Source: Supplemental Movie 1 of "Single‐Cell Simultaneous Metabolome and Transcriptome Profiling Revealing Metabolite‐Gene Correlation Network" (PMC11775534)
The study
The authors develop a method to profile metabolites and RNA from the same single cell, using primary peritoneal macrophages from 6-month-old male C57BL/6 mice. A nano-capillary with an opening of about 300 nm first takes a tiny volume of cytoplasm for mass spectrometry; a second, wider capillary is then used to collect the cell for RNA sequencing.

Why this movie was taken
The text cites it for the second step. A glass capillary with an opening of about 9 µm, filled with lysis buffer containing 0.1% Triton X-100, is held on a micromanipulator and connected to an air pump that can apply negative pressure. Single panel; the grey image appears to be transmitted light with no fluorescent marker. The methods name an Olympus IX51 microscope. The treatment of these cells, frame interval, playback speed and scale are not given; no clock or scale bar is visible in the two frames seen. Whether the earlier nano-capillary step is also included is not stated. Overall image brightness differs greatly between the first and last frames.

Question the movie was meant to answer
What happens to the targeted cell when the capillary is brought to it and the pump is used?

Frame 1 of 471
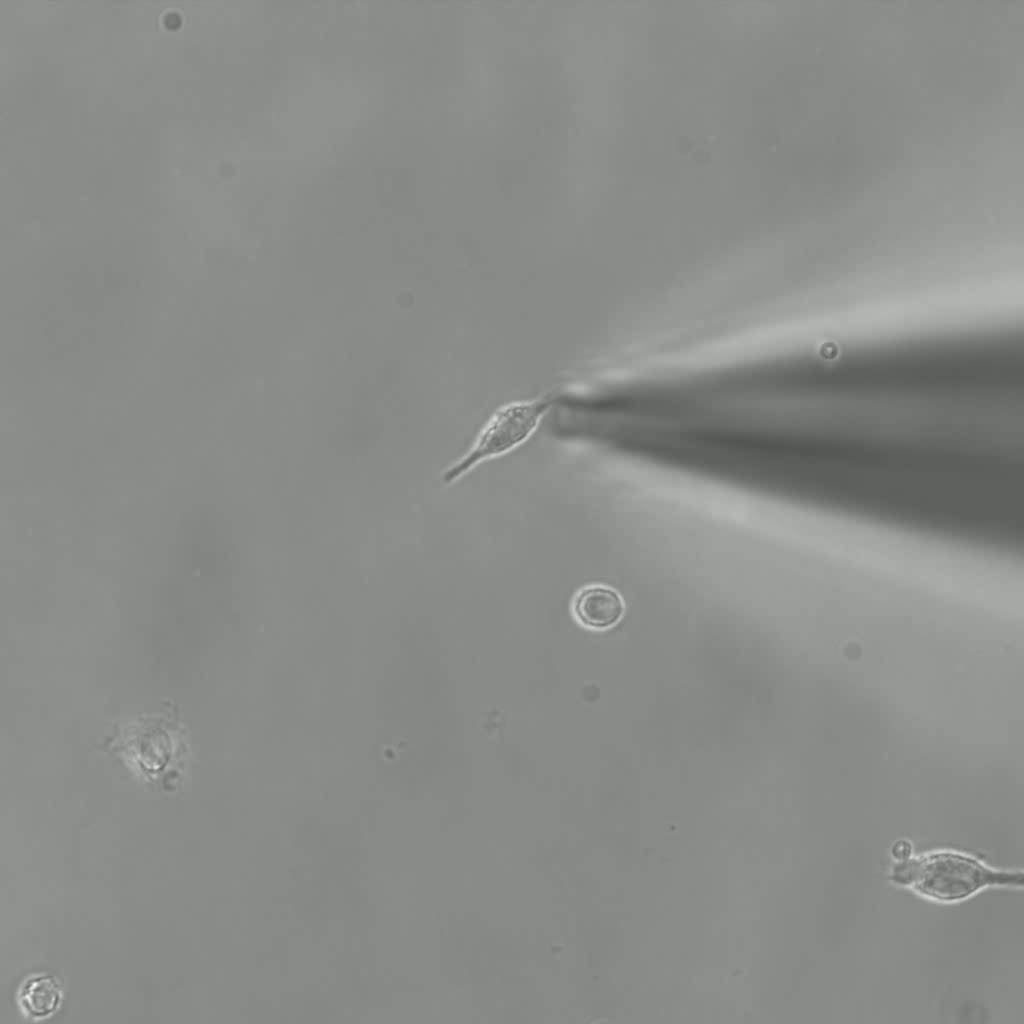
The targeted cell, probably a peritoneal macrophage, is still intact and anchored, with a wide capillary mouth right beside it. It has a spindle-shaped body, a granular interior and a continuous, refractile outline, and it sends out two opposite processes, one ending at the capillary tip. Macrophages hold such shapes with actin and microtubules and grip the substrate through integrin-based adhesions, while the plasma membrane and cortex contain the cytoplasm and nucleus. RNA is protected only while that boundary holds.

The experiment tests whether suction can overcome this adhesion and draw the cell through a roughly 9 µm opening. The body looks comparable to the tip in width, so it may have to deform, or it may tear. Triton X-100 in the capillary should dissolve membrane lipids and release RNA; leakage could also damage the cell before capture.

Neighbours give untouched references: a flattened, spread cell, rounded cells that are probably weakly attached, and another elongated cell with a small vesicle or bleb-like body at one end. The target shows no blebbing, swelling or stretching into the mouth, so there is no sign yet of effective suction or lysis. Tip and process overlap in projection, so true contact is uncertain, and an earlier nano-capillary sampling cannot be excluded.

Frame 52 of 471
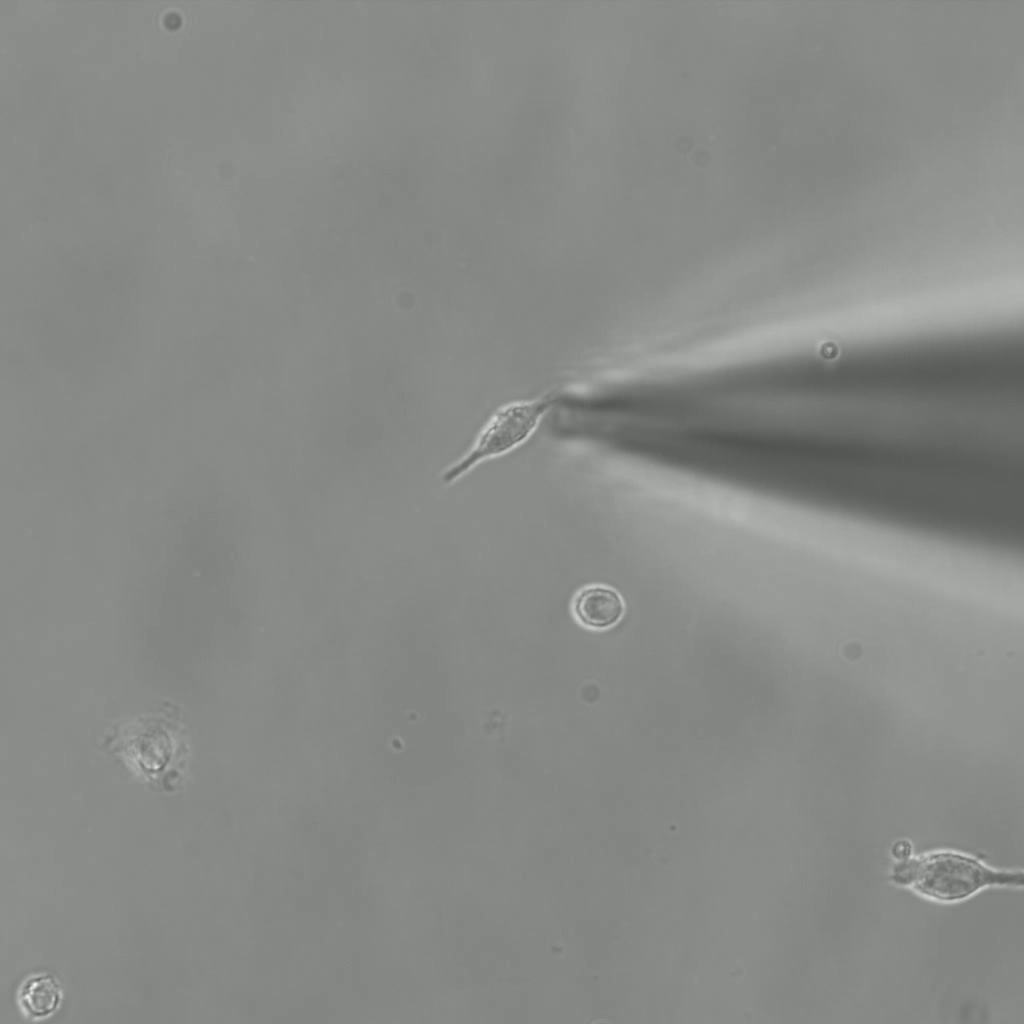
The targeted cell is holding its shape and its grip on the substrate, so any force or detergent reaching it is still too weak to deform or lyse it visibly. Its spindle body, granular interior, sharp refractile border and both processes stay the same while the capillary remains beside it, and the free end of the far process has not slipped. Adhesion and cortical tension are probably still carrying whatever load exists.

The unchanged border also argues against substantial Triton X-100 damage so far, since permeabilised cells typically lose refractility and internal contrast. The buffer is probably held in the capillary or diluted as it leaves, though early, small leaks in the membrane would be invisible here.

The medium is not quite still, however. Two loose specks that start side by side both creep toward the cell and the mouth, one more than twice as fast as the other, while the neighbouring cells and a nearby particle cluster stay put. A weak inflow into the open capillary is the likeliest cause, with the slower speck perhaps closer to the substrate. Other slow currents cannot be excluded, and the flow is far too gentle to move an attached cell.

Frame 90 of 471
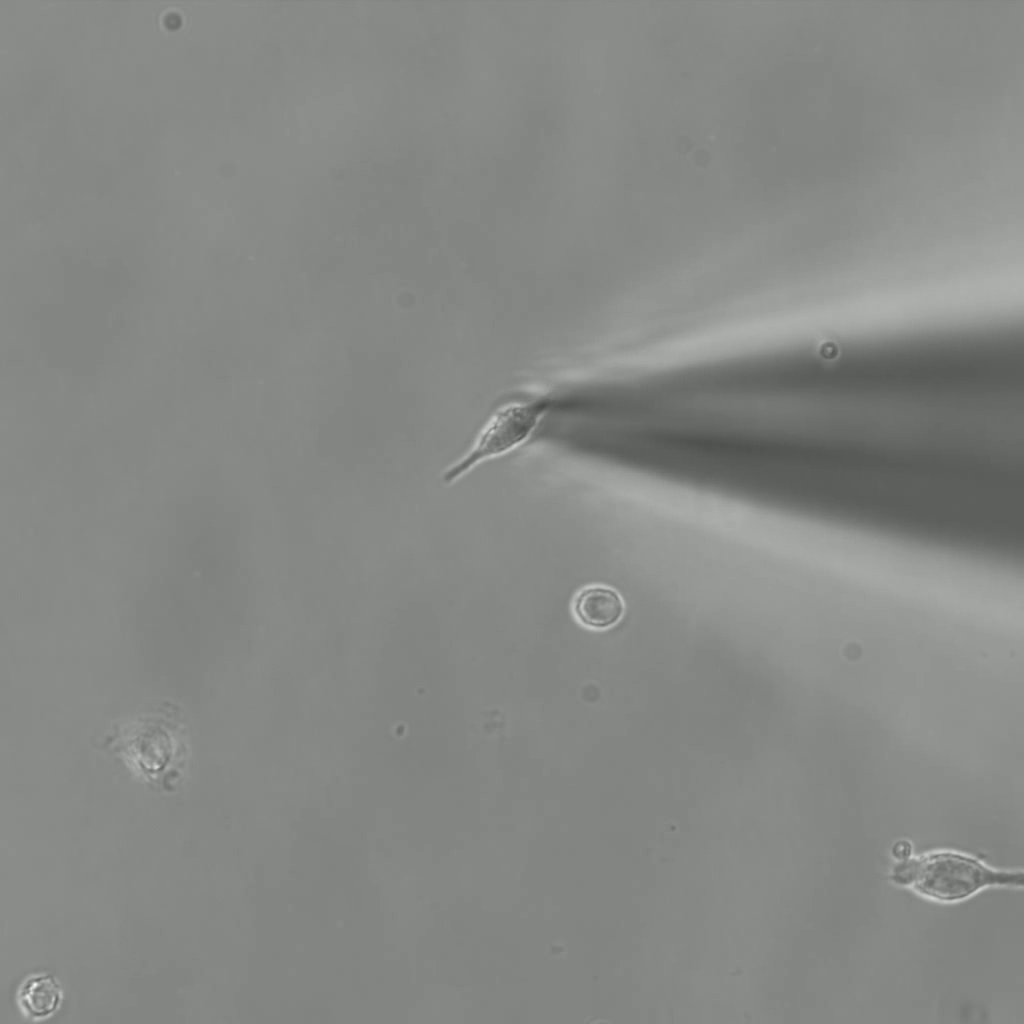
The targeted cell stays anchored and unstrained while the capillary, not the cell, closes the gap: the mouth advances over the near process in one step and onto the shoulder of the cell body in a second, just before the end of the interval. The body and the tip of the far process keep their places, so the adhesions have not slipped and the cell is not yet being drawn in.

A rigid tip pushing sideways should dent or shift the soft cortex. Neither is visible, so the blurred tip probably lies slightly above the cell or touches it only lightly. Covering the near end should concentrate later suction there and test the attachment of the remaining cell.

The visible part of the body keeps its granular interior and sharp border, so closer exposure to the Triton buffer has not caused obvious lysis. The covered end cannot be judged, because the glass distorts its image. Neighbouring cells remain unchanged, while the two loose specks keep creeping toward the mouth, which fits a weak, steady inflow too gentle to load the cell.

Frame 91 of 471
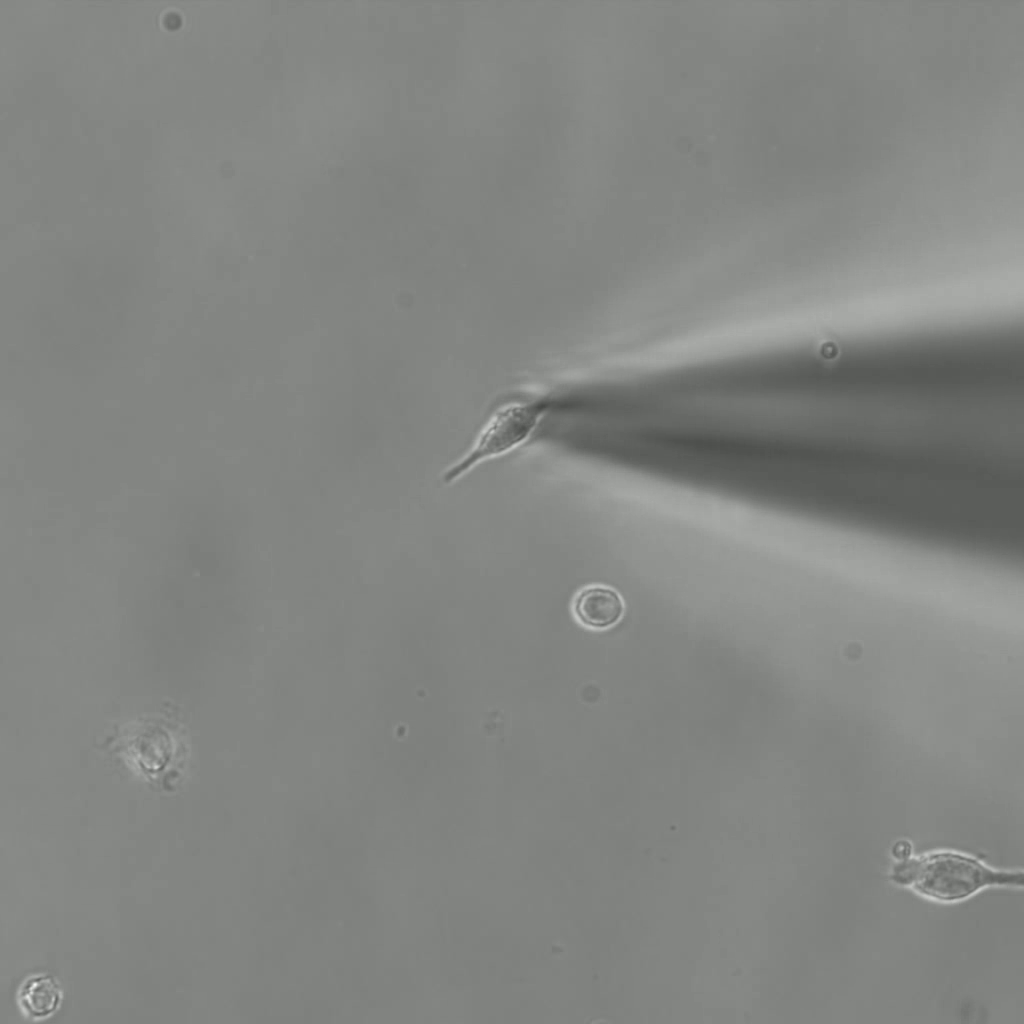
The targeted cell did not visibly change over this single frame step: its body, the tip of its far process and its refractile border keep their places while the capillary mouth rests over its shoulder. The macrophage's adhesions and cortex are therefore still intact as far as this view can show, with no stretching toward the opening and no loss of internal contrast that would suggest lysis.

One frame is too short to show slow yielding of the cortex or gradual membrane damage, so this adds little beyond ruling out a sudden capture or rupture at this moment. The neighbouring cells and the small round body seen over the capillary shaft also hold still, which gives no sign of strong flow, although weak suction at the hidden end of the cell remains possible.

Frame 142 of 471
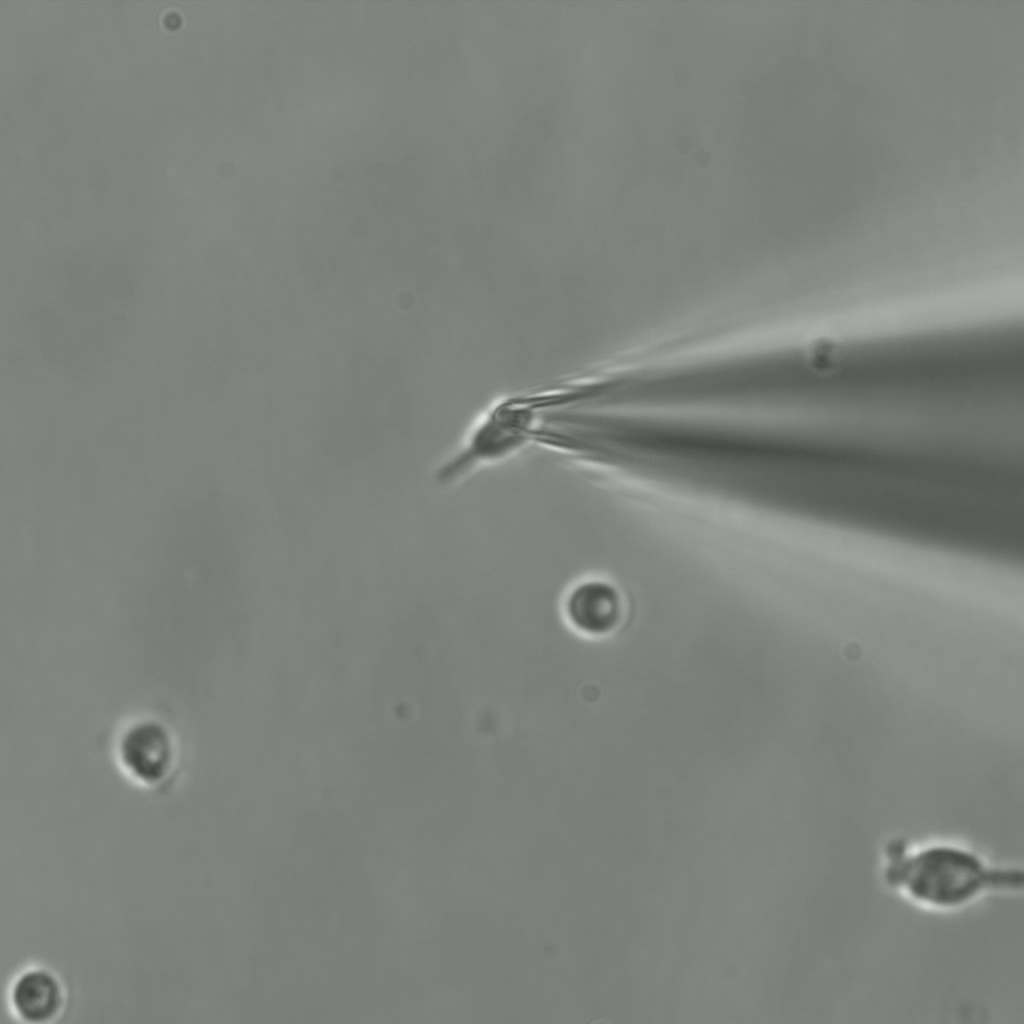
The targeted macrophage remains anchored while the capillary mouth comes down onto the shoulder of its body, setting up capture rather than achieving it. After a single refocus above the cells, the mouth and walls gradually sharpen while the neighbours' blur stays constant, so the tip itself is moving, probably downward. This supports the earlier inference that it had been hovering above the cell. The small ring now over the body is probably the opening, or cortex pressed against it.

The far process keeps its attachment, and the body is not visibly elongating into the glass, so the adhesions still hold. The loose specks, though blurred, continue toward the mouth, so a weak inflow probably still passes through a gap between rim and cell. Closer apposition should narrow that gap and direct suction onto the cell itself.

The darkened, smoother interior is not evidence of lysis, and the spread neighbour has not rounded up: all cells changed together with focus. Small detergent leaks would be hard to detect in this plane.

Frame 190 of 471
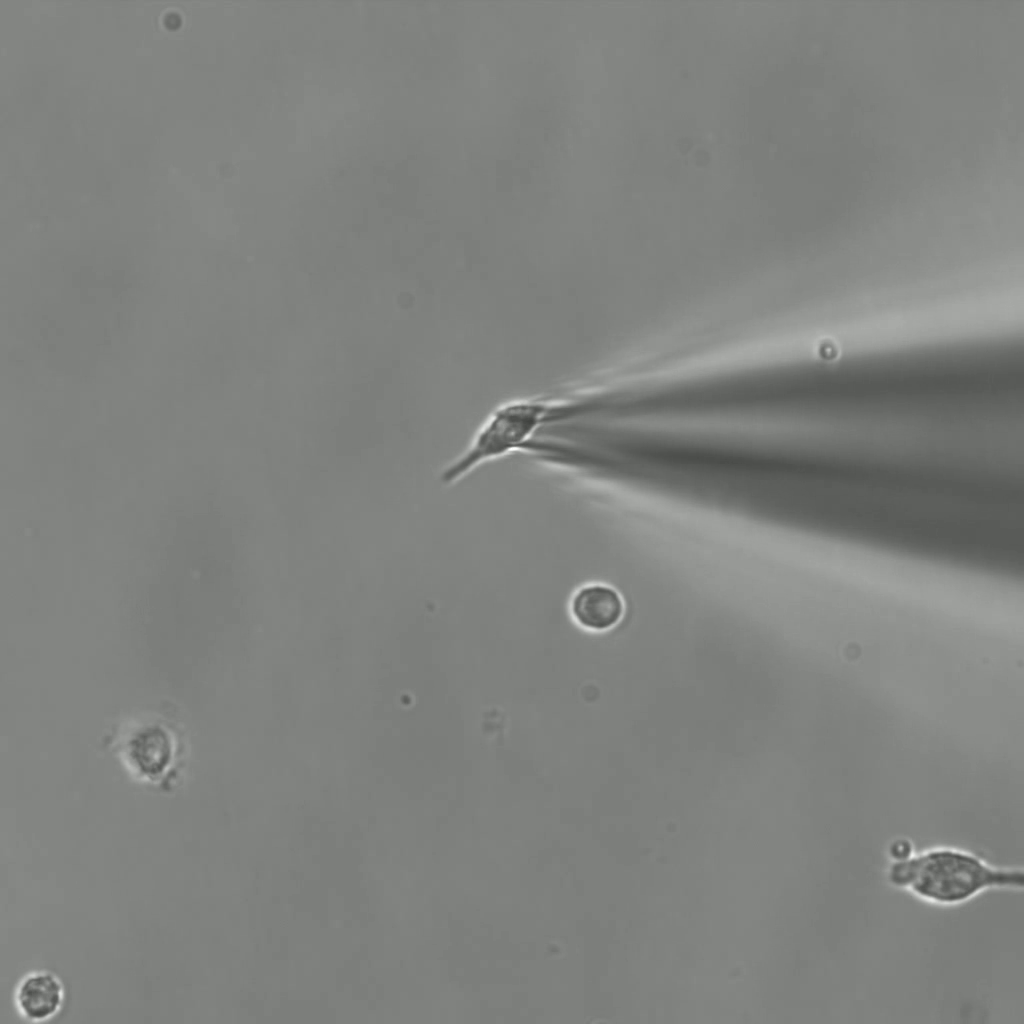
The targeted macrophage is still anchored and outside the capillary, whose mouth has been re-centred over the near end of its body. The mouth slides sideways early in the interval and then stays nearly still, so its walls now lie on either side of the cell's near end. Neither the far process nor the body follows this slide, which suggests that the adhesions hold and any contact is light. Better alignment should let suction load the whole near end rather than one edge of the cortex.

Later, a refocus toward the cells restores the target's granular interior and sharp border, and the spread neighbour's thin, ruffled margin. This strengthens the earlier view that the smooth, dark look was optical, and it argues against gross Triton lysis. The ring seen earlier on the shoulder does not persist as a lasting dent, so it was more likely the opening than deformed cortex. No stretching into the glass is visible. Both loose specks still approach the mouth, the nearer one faster than before, as expected for inflow into a small opening. Weak suction is therefore probably present, but the rim does not yet seal well enough for it to load the cell.

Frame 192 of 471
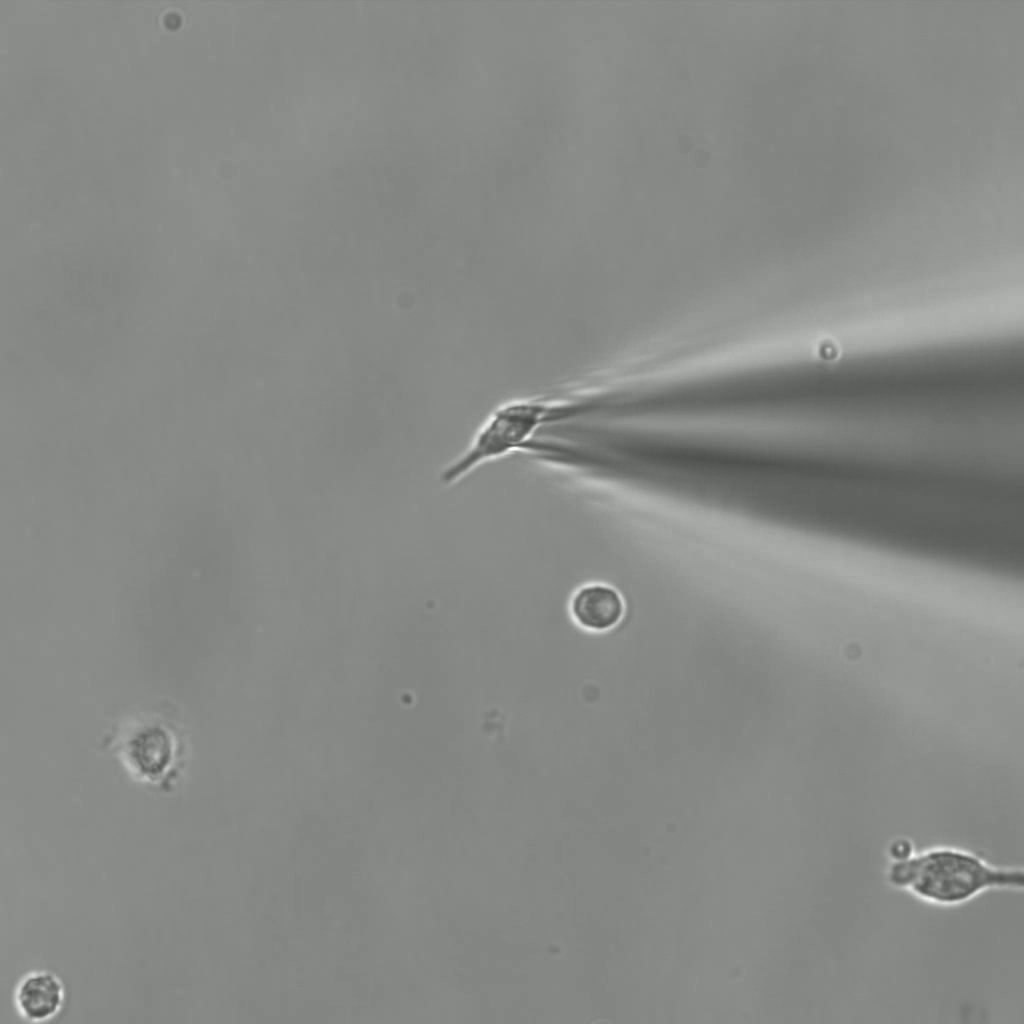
The targeted macrophage did not visibly change over these two frame steps: its body, far process and refractile border keep their places between the capillary walls, so its adhesions and cortex still hold it outside the glass. Its granular interior also persists, giving no sign of sudden lysis by the Triton buffer. The slight brightening is shared by the whole field, so it does not report a loss of cell contents.

The neighbouring cells and the small round body over the capillary shaft stay put as well, so nothing suggests strong flow toward the mouth. This rules out abrupt capture or rupture at this moment, but two steps are too few to exclude weak suction, slow creep of the cortex or early membrane leakage at the end hidden by the glass.

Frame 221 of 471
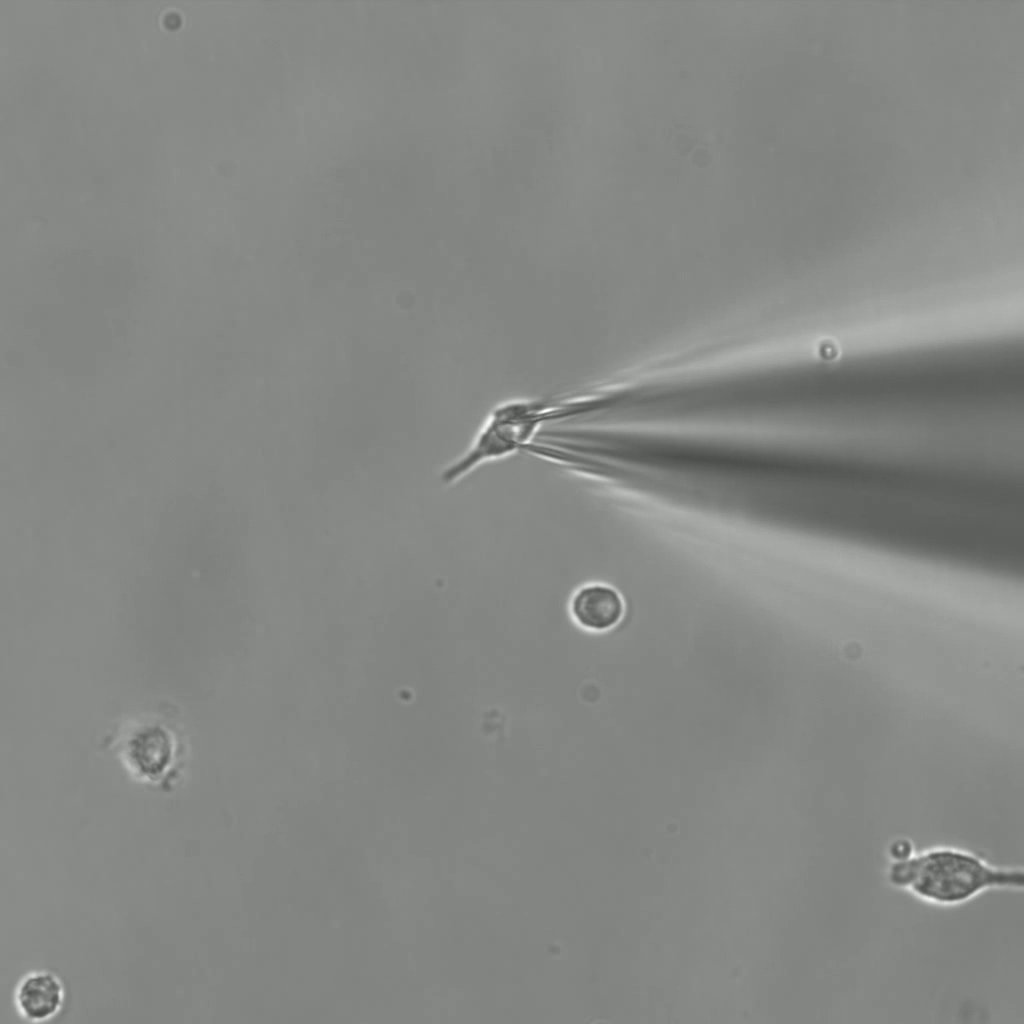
The targeted macrophage is still anchored and outside the glass while the capillary settles further onto its near end, and the opening is probably beginning to seal against the cell. The walls and rim sharpen gradually through the interval while the neighbours keep the same focus, so the tip itself is descending into the cell's plane.

The loose specks support a seal. Both had been creeping toward the mouth since the start; they continue in the first part of this interval, then slow together almost to a stop as the rim settles. A cell pressed over the opening would block inflow in just this way, although the operator lowering the suction would look the same.

A bright patch with sharper dark edges develops in the body beneath the mouth. The rim may be pressing the cortex inward, but refraction by the glass could give the same pattern, so indentation is not proven. The far process does not slip or shorten and the body does not lengthen into the opening, so adhesions and cortex still resist any load. The exposed part of the cell keeps its outline, giving no sign of gross Triton lysis.

